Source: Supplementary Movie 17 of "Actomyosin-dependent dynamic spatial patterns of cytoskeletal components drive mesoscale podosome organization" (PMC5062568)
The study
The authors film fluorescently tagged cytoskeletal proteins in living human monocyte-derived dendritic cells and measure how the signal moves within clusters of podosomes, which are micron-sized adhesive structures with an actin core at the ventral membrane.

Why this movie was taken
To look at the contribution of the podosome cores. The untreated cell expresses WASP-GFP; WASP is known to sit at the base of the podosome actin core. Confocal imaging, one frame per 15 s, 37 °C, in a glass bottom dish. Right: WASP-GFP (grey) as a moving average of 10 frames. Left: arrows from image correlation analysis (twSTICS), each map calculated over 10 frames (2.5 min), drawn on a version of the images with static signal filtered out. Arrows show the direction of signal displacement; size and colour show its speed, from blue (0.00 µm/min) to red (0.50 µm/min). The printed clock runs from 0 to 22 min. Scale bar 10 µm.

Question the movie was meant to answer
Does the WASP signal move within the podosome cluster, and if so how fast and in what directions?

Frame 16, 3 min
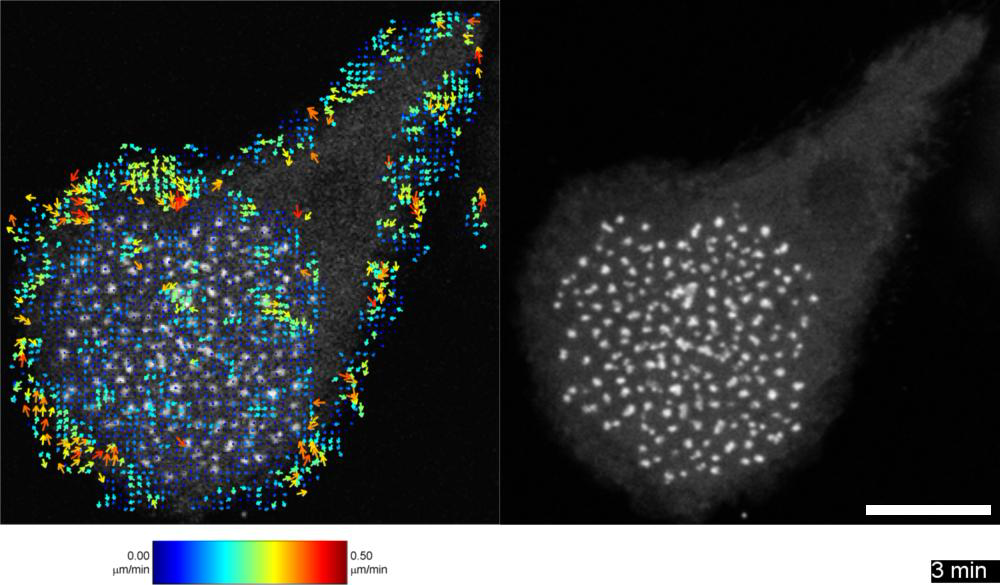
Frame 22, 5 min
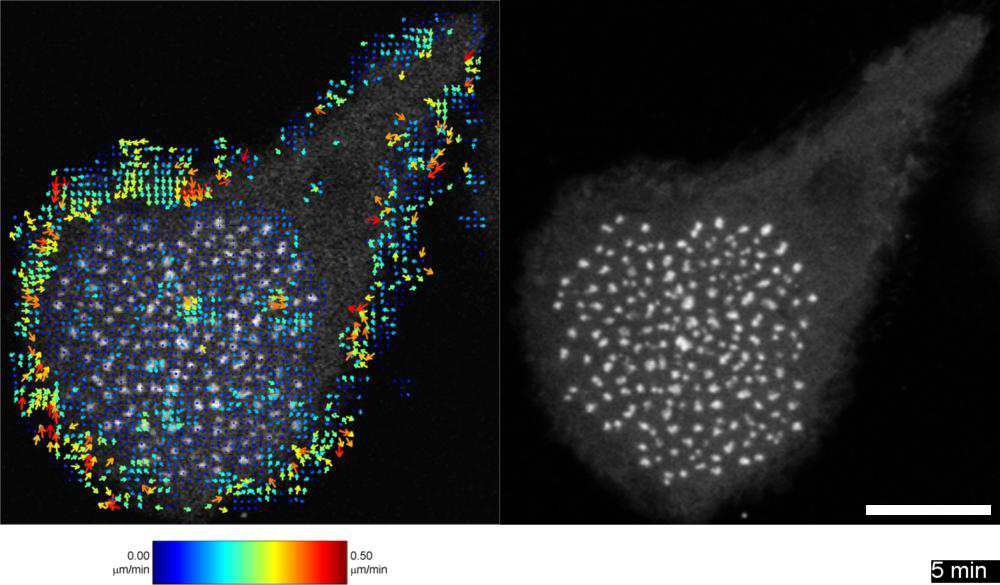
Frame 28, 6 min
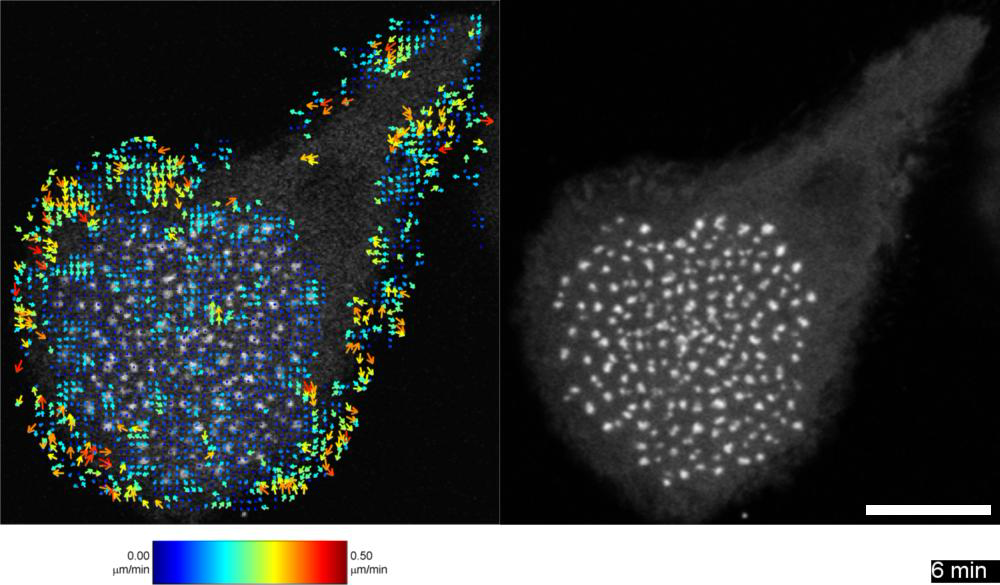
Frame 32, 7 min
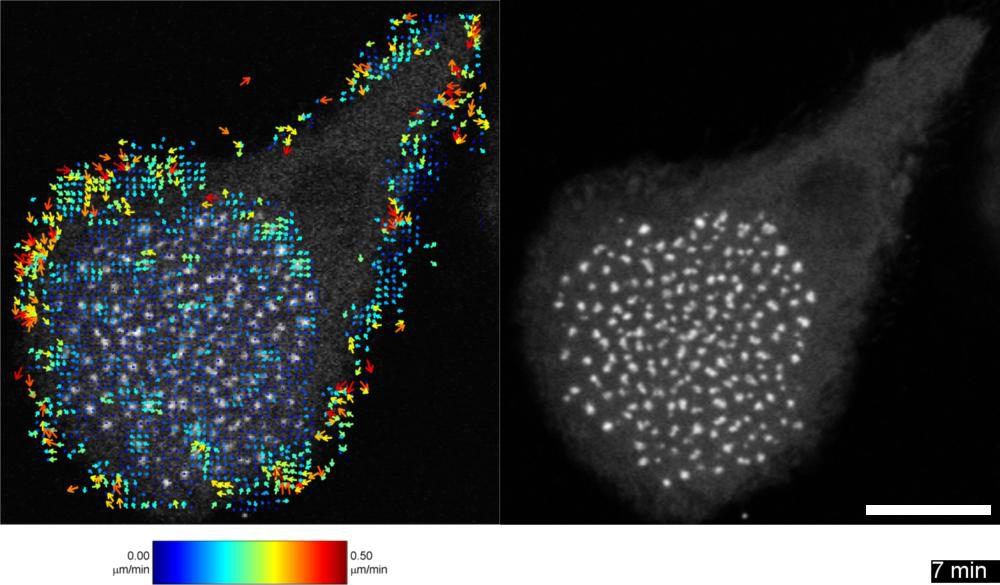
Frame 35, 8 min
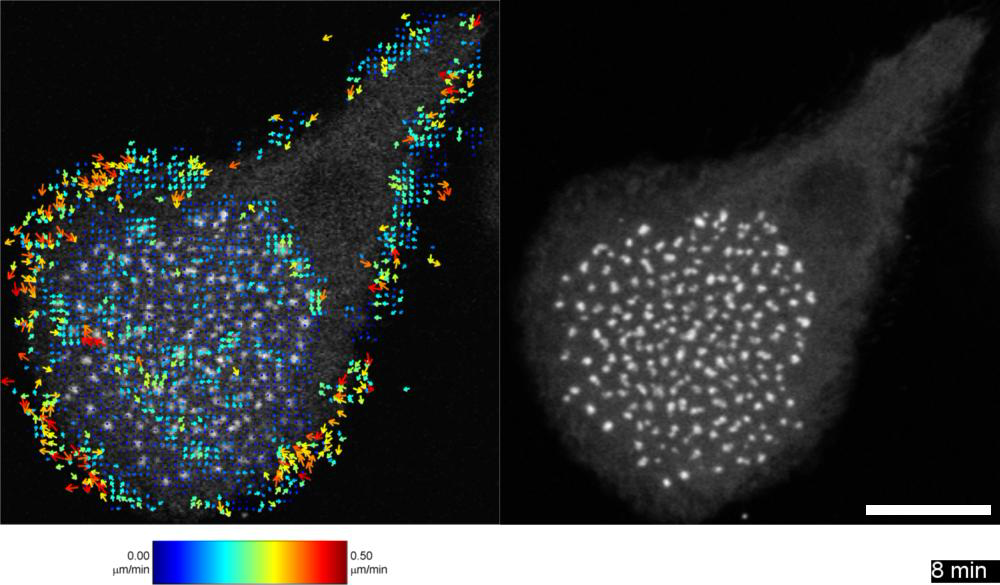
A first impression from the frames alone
Strong WASP loading is confined to the cluster centre. Seen in the frames: the conspicuously large, bright cores (about 3-5, 9-10, 13-15 and 18-19 min) appear mainly in the middle of the cluster, while rim cores stay more uniform. My tracking notes place the brightest cores within about 4 µm of the centre, where cores are slightly more crowded and new ones appear more often. Inference: central podosomes sit in a different mechanical or supply state, for example with more neighbours sharing links or more available WASP, so the cluster may have an organised interior and not be a lattice of equivalent units. A slight height difference of the ventral membrane, or accidental merging of crowded cores within the 10-frame average, could mimic this.

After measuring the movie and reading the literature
Big WASP spots: centre and rim, not centre-only
In the one cell filmed with WASP, the heaviest WASP spots are over-represented near the middle of the podosome cluster, largely at a single site, but the rim also holds many of them and its spots are on average brighter; no other WASP cell could be tested.

The decisive test, the same measurement in other WASP cells, cannot be run: the paper recorded nine but supplies one. Nor can physical fusion be tested, because the film is a 10-frame average, or the effect of membrane height. What follows concerns one cell.

Podosomes in a cluster could be equivalent units, or interior and rim could differ. The reader saw the largest WASP cores in the middle. That is half right. Of 359 detections in the heaviest 2%, 115 lie within 4 µm of the centroid, twice the number expected from core count, and in 5 of 9 ten-frame windows the centre outdoes the rim. The interior is also denser, more variable in core size, and has more apparent births.

But loading is not confined to the centre. It is U-shaped, highest in the innermost 2 µm and in the outermost ring. Another 128 of the 359 lie beyond 9 µm, and mean peak brightness is higher at the rim in 9 of 9 windows. That lead depends on subtracting background, which is stronger in the centre; ranked on raw intensity the centre wins. Discs placed elsewhere in the cluster often match the centre's enrichment, which stays below the 95th percentile.

Much of the central excess is one site that fills in four episodes; without it the centre equals the rim, though both still exceed mid-radius. Neighbouring cores appear to close up into the large one and part again. Around 20 large interior events, signal concentrates into the core (share 0.24 to 0.41), but the local total also rises by about 12%, some 40-65% of what the core gains, and in the first filling the number of peaks rises. Merging alone is therefore not enough: crowding and real local gain both seem to contribute, and I cannot apportion them securely.

In actin, 0 of 6 cells show the same excess of heavy cores at the centre; one has a raised central mean by radius. Actin is not WASP and several of these clusters are irregular, so this weakens but does not exclude a central WASP state.

The source paper names core splitting and merging; its WASP figure (Supplementary Fig. 6) shows speeds and correlations, not loading by position. The nearest work reports larger peripheral podosomes in macrophages and a mechanical difference between centre and rim in monocytes. The reader's mechanism, a distinct central mechanical or supply state, is unsupported. What remains is a weak lead: one refilling site in one cell.

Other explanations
1. Centre-specific mechanical or supply state (reader's inference): about 10%. For: 2-fold enrichment, more births, larger size spread, strong windows at frames 41-60. Against: rim at least as loaded; not beyond off-centre discs; 0 of 6 actin cells. Not tested: other WASP cells, WASP with myosin II inhibition, tension.
2. A persistent local WASP-accumulating spot, unrelated to being central: about 15%. For: 4 fillings; mean disc total above 99% of random interior discs (40457 v median 29268); net gain above. Against: one site, one cell; no substrate or activator channel.
3. Optical crowding blurred by the 10-frame average, with no fusion: about 10%. For: the centre is denser. Against: net local gain. Raw frames are not available.
4. Height, thickness or out-of-focus haze as main cause: about 5%. For: inter-core background falls from 69 to 47 from centre to rim, and raw ranking strengthens the central bias. Against: background-subtracted size still shows the excess, and peaks are lowest at mid-radius. The rim's brightness lead itself depends on background subtraction. No membrane reference exists.
Not found: drift (mean 0.004 µm/min) or systematic inward movement of cores.

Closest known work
Nearest opened: PMC5802837 (passages read): macrophages have large, dynamic peripheral 'precursor' podosomes and smaller inner 'successors'. Same: podosomes differ by position, and larger ones at the edge, as the bright rim here. Differs: macrophages, leading edge to rear; no central heavy class.
PMC9189428 (passages read): monocytes indent the substrate most at the cell centre, with a stable peripheral traction ring and transient traction inside; peripheral podosomes lack neighbours on one side. Same: interior differs from rim mechanically. Differs: forces on a soft substrate, no WASP loading, no rise in central density.
PMC5062568 (source, passages read): core merging and splitting named, not mapped.
PMC10202956 (one passage read): oscillating podosomes; no radial core size in that passage.
Search results only, not opened: PMC6858452, PMC3037472, PMC5765046.
What is left as new: only a description, in one cell, of a U-shaped WASP loading profile with one refilling interior site.

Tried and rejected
My own first reading, that most of the large cores' excess is merely redistributed, did not survive checking: the local total rises by roughly 40-65% of the core's gain. Lobe counting inside big cores failed (almost no lobes found even in visibly bilobed cores) and is not used. First cross-movie script returned nothing; the next had masks that took in lamella, replaced by a check. First segmentation included a dust dot (its raw ranking is quoted with that caution). Radial inflow: none. Limits of the actin comparison: blebbistatin cell fragmented, s8 fields cropped, s7 cluster irregular, so centroids are less meaningful there.

